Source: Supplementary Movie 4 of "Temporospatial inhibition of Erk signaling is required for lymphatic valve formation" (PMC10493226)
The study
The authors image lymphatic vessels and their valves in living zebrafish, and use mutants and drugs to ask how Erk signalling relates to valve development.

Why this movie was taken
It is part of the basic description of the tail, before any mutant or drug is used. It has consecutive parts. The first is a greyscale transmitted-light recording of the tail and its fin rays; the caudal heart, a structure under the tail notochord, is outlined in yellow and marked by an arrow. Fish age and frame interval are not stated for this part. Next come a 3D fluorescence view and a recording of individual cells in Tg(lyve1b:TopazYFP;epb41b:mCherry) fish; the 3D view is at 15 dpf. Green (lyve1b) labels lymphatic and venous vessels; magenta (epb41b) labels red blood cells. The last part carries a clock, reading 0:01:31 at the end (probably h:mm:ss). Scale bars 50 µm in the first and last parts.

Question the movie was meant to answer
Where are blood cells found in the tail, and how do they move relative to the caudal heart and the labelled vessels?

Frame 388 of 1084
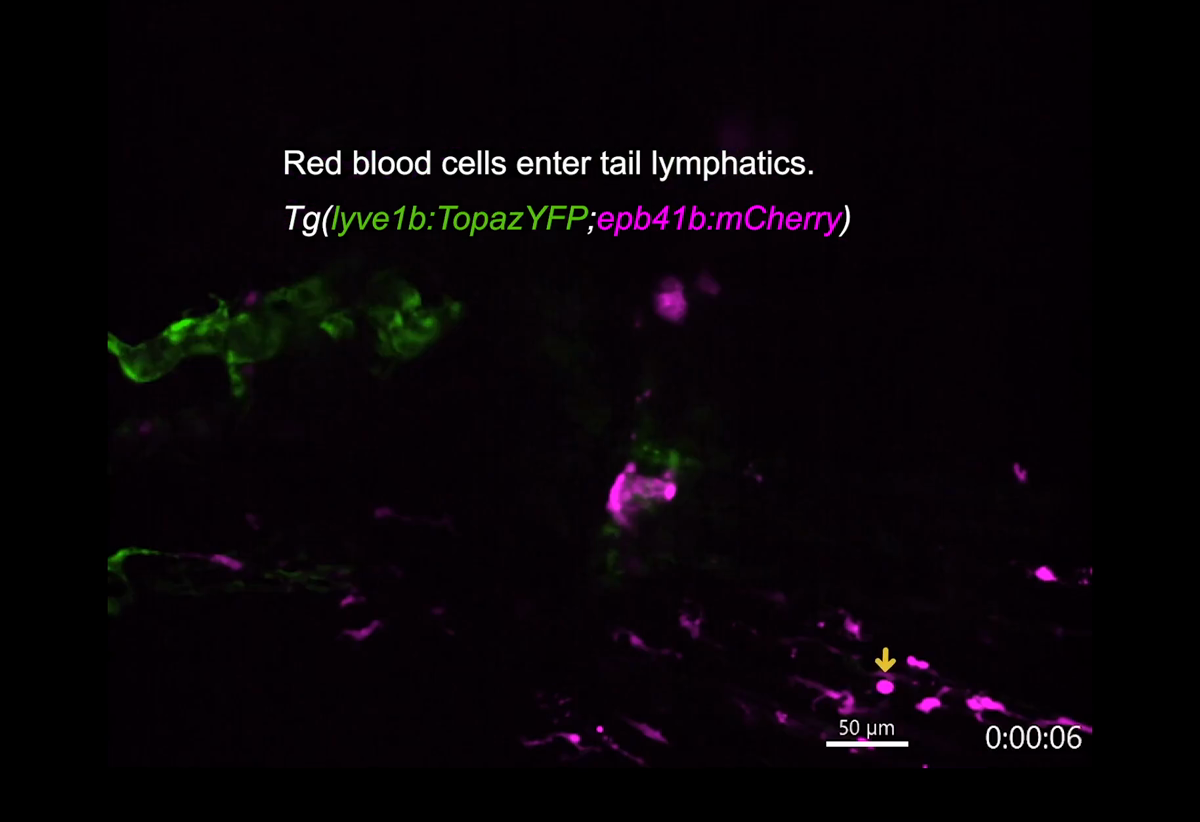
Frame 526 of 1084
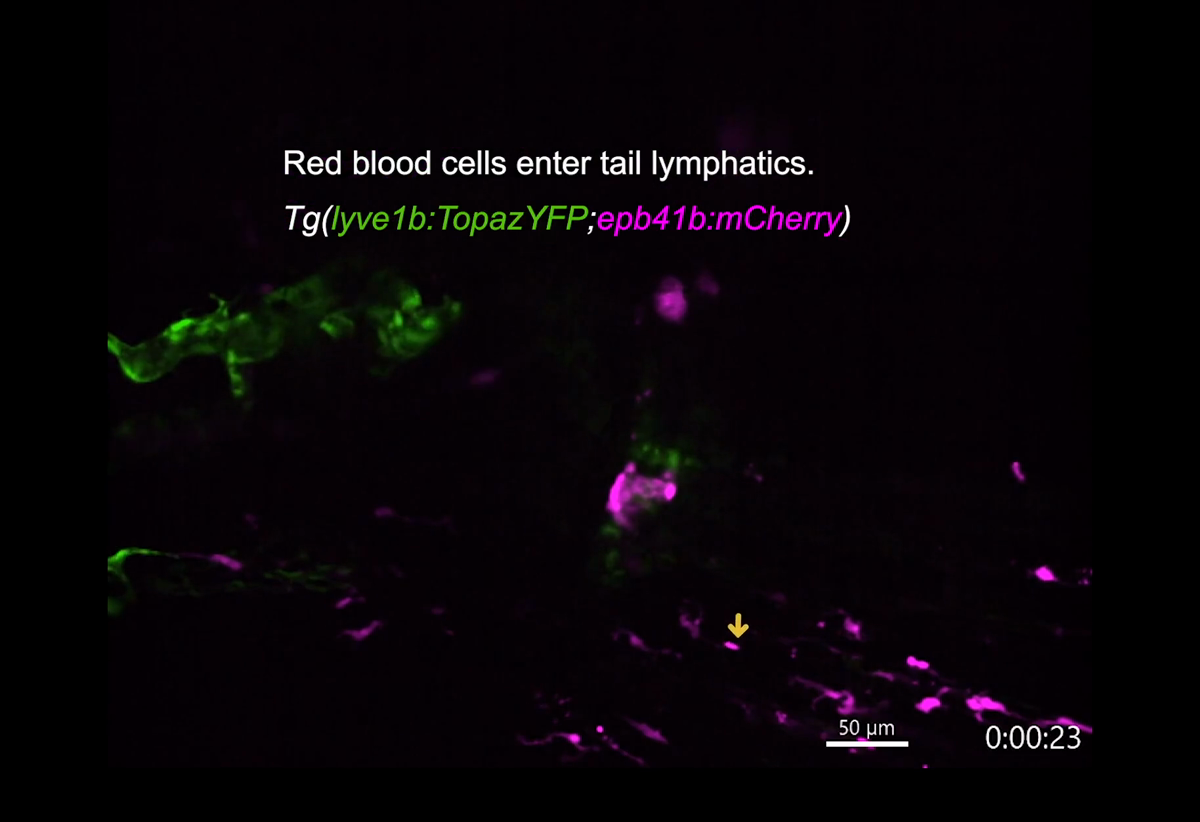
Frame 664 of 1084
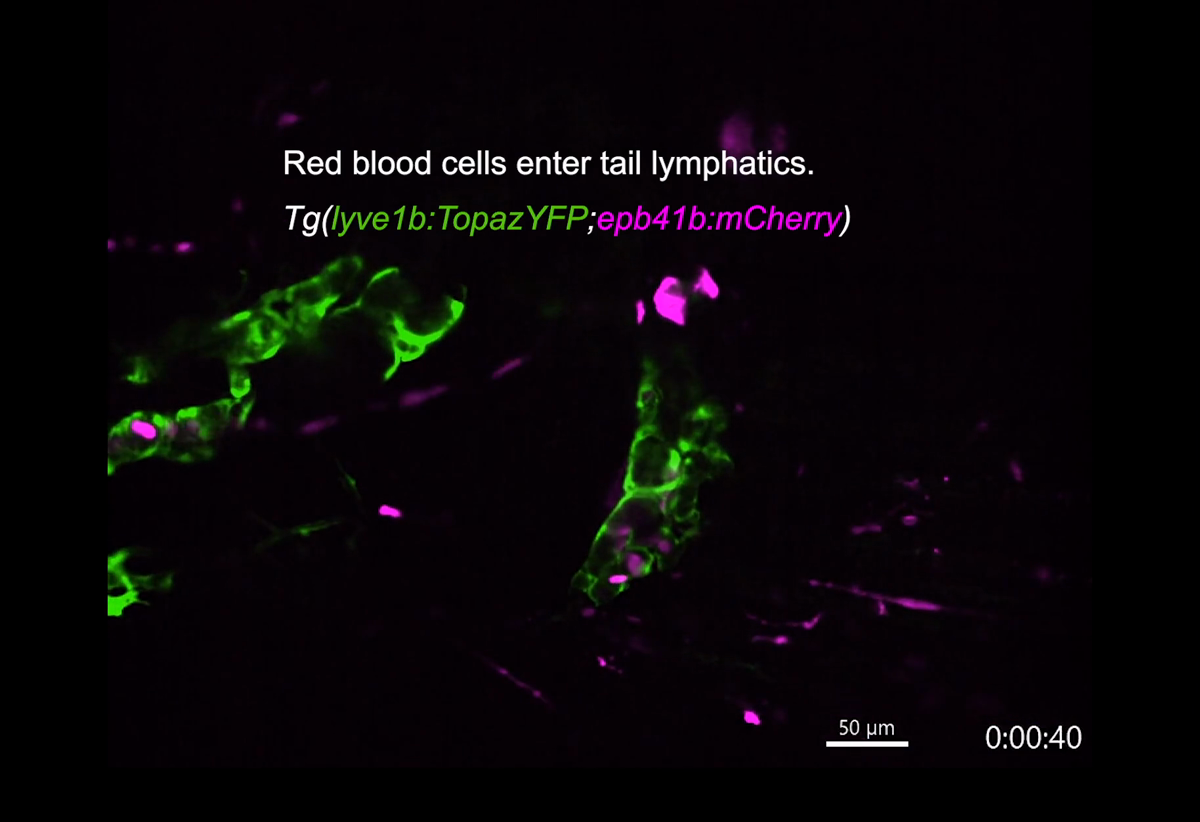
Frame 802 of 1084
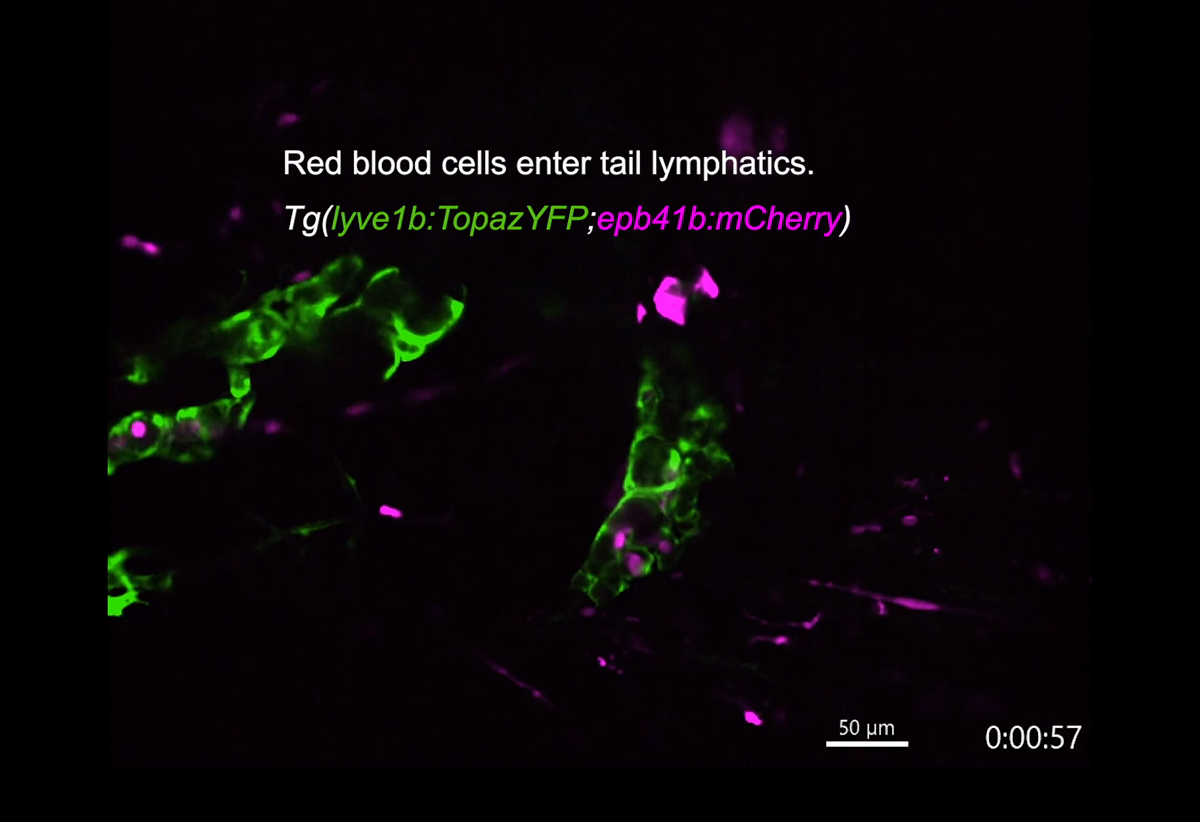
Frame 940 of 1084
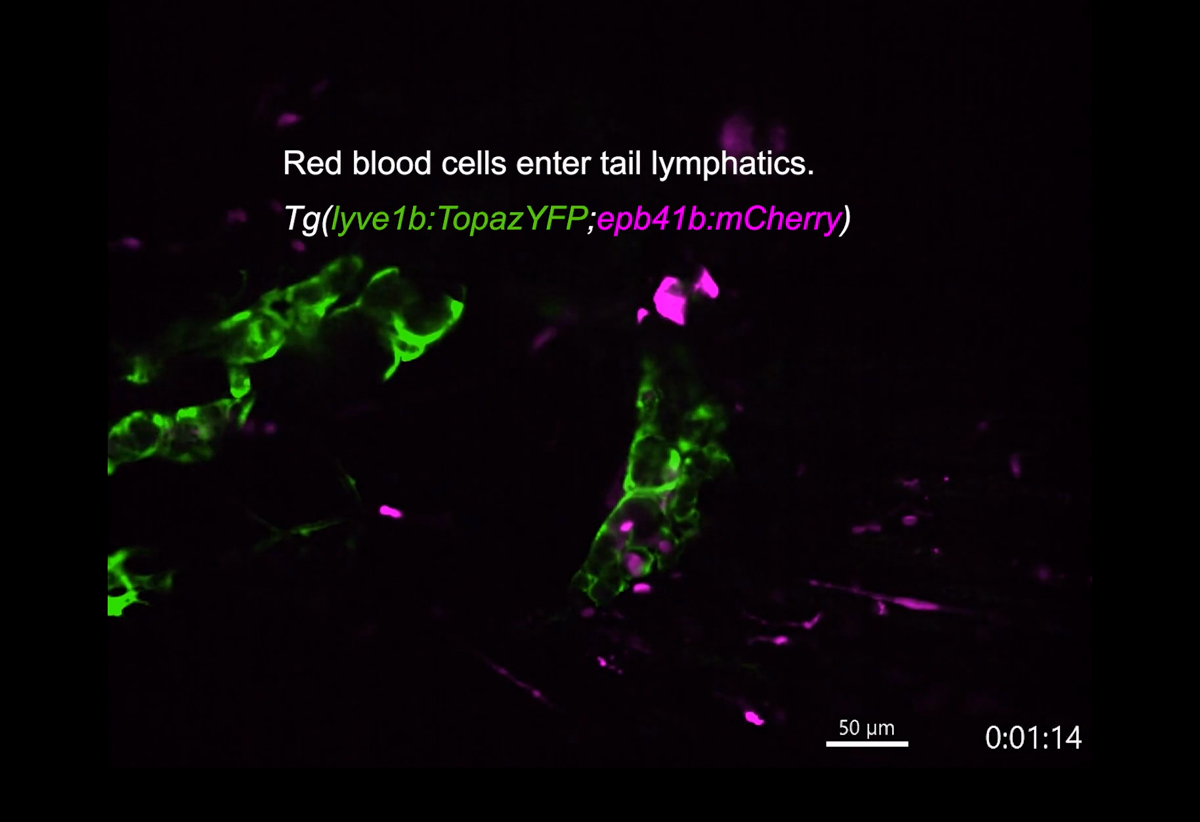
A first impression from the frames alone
A sparse, slow red-cell stream outside any lyve1b-positive wall feeds the lymphatic. The arrowed cells move parallel to the fin rays at about 6 µm/s (first) and 15 µm/s (second), and only two entries are seen in about 85 s, while the unlabelled channel nearer the trunk carries cells too fast to match between images. Other fishes are known to have a secondary circulation with few red cells, fed by narrow links from primary vessels. Inference: the tail lymphatic may normally receive a plasma-rich, cell-poor inflow of this kind, not an accidental bleed. Slow drainage of cells loose in tissue could look the same.

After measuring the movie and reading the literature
Two fin red cells take one lymphatic route
In one zebrafish tail, two of two red blood cells that could be followed took the same winding route through the fin into a lymphatic vessel, about 40 seconds apart, which suggests a narrow fixed channel; whether it is a blood vessel, and whether it is normal or opened by handling, was not tested.

The tests that would settle this could not be run: no endothelial marker, blood tracer or unhandled fish accompanies the recording. What follows rests on two cells in one fish.

The first reader proposed that the tail lymphatic of a zebrafish normally receives a slow, cell-poor stream like the secondary circulation of other fishes. The observation holds. The first arrowed cell covered 179 µm outside the lymphatic at 6.1 µm/s, the second 122 µm at 16.7 µm/s. A kymograph of the route shows only these two cells; at one point a cell is present in 1 of 95 images, against 14 of 95 in the trunk-side channel. The entry rate is poorly known, because focus was moved and the entry site is in view for about 58 s.

The strongest result was not in the original note. The second cell, about 40 s later, retraced the first cell's winding route with a median separation of 0.7 µm, although the route bends up to 16 µm from straight. Both dimmed at the same place and crossed the wall at the same place, then slowed and stayed in the sac. A fixed, narrow route is the simplest reading of two out of two cells. Not everything matched: only the second cell paused at the wall, the first slowed elsewhere, and drift was checked only within the later focal plane.

What the route is made of is inferred. It has no lyve1b signal, which excludes only a lyve1b-bright wall. In an older fish, Supplementary Movie 6 shows strands in the blood-vessel channel along the lower rays reaching the lymphatic's ventral tip, so a fin microvessel is likely; but that view is a projection, its channel includes red cells, and the paper calls these lymphatics blind-ended. A fixed tissue cleft, or a track from a small bleed, remains possible.

That the inflow is plasma-rich or normal is not supported. Nothing measures plasma, and the authors report red cells in the tail lymphatics of some fish, more obviously after stress or handling; fish were in tricaine and agarose.

The paper already reports the entry and its stress dependence. A review I opened describes low-flow secondary vessels that carry blood in hypoxia or exercise. The closest primary papers could not be opened, and images of Supplementary Figures 1 and 10 were not seen, so overlap may be larger. What is left is a measured shared route and entry point: a new case of a known kind.

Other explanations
1. Fixed cleft beside a ray, or a track opened by a small bleed, or cells carried by interstitial flow into an open lymphatic end: 0.2. For: blind-ended lymphatics, static mCherry bodies in the fin, no visible wall. Against freely diffusing cells: 2 of 2 on one bent route. The route match does not exclude a fixed cleft.
2. Blood vessel crossing the lymphatic only in projection: 0.1. For: strands overlie the lymphatic in Movie 6. Against: cells sharp between green walls in one plane, slowing and staying there.
3. Thin lymphatic branch too dim in lyve1b: 0.1. For: faint green strand nearby. Against: it is 15-25 px off the path.
4. Tracking, drift or arrow artefact: under 0.05. Against: zero drift within the later plane, tracks drawn on the cells and not the arrows. Drift between the earlier and later planes was not measured.

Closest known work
Nearest opened: PMC11457512 (review, passages read). Same: low-flow secondary vessels linked to arteries, nearly without blood at rest but carrying it in exercise or hypoxia; fin lymphatics become low-flow blood-carrying vessels. Differs: it covers anal and dorsal fins and, in the passages read, gives no cell tracks or entry site for the tail lymphatic. Left as new: two tracked cells sharing one route and one entry point in one larva.
PMC10493226 (source, passages read): entry and stress dependence reported; route not.
PMC2775321 (Dahl Ejby Jensen 2009): not openable; from memory, hypoxia and nitric oxide open arterial-lymphatic conduits in zebrafish and glass catfish. This may already cover the conduit; a lead, not a test.
PMC9875863 (Das 2022): not openable, known through the review. Rummer 2014: seen only as a reference there.
PMC5818000 (abstract only): mouse embryo red cells leak and are cleared by lymphatics; the leak rival.

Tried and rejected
Free diffusion through open tissue: disfavoured by the shared route, but a fixed cleft is not. A lyve1b wall in boosted green: none on the path. A gate at the wall: 1 of 2 cells waited. Heartbeat pulsing: not testable at 0.61 s per image. Movie 7 dextran: injected into the tail lymphatic itself, so silent on inflow from blood. Movie 14: shows the caudal heart to vein valve, not the fin. Movie 5 (fli1, about 1 mpf): no lymphatic label, no junction could be judged. Two scripts failed (memory, missing frame) and were rerun.

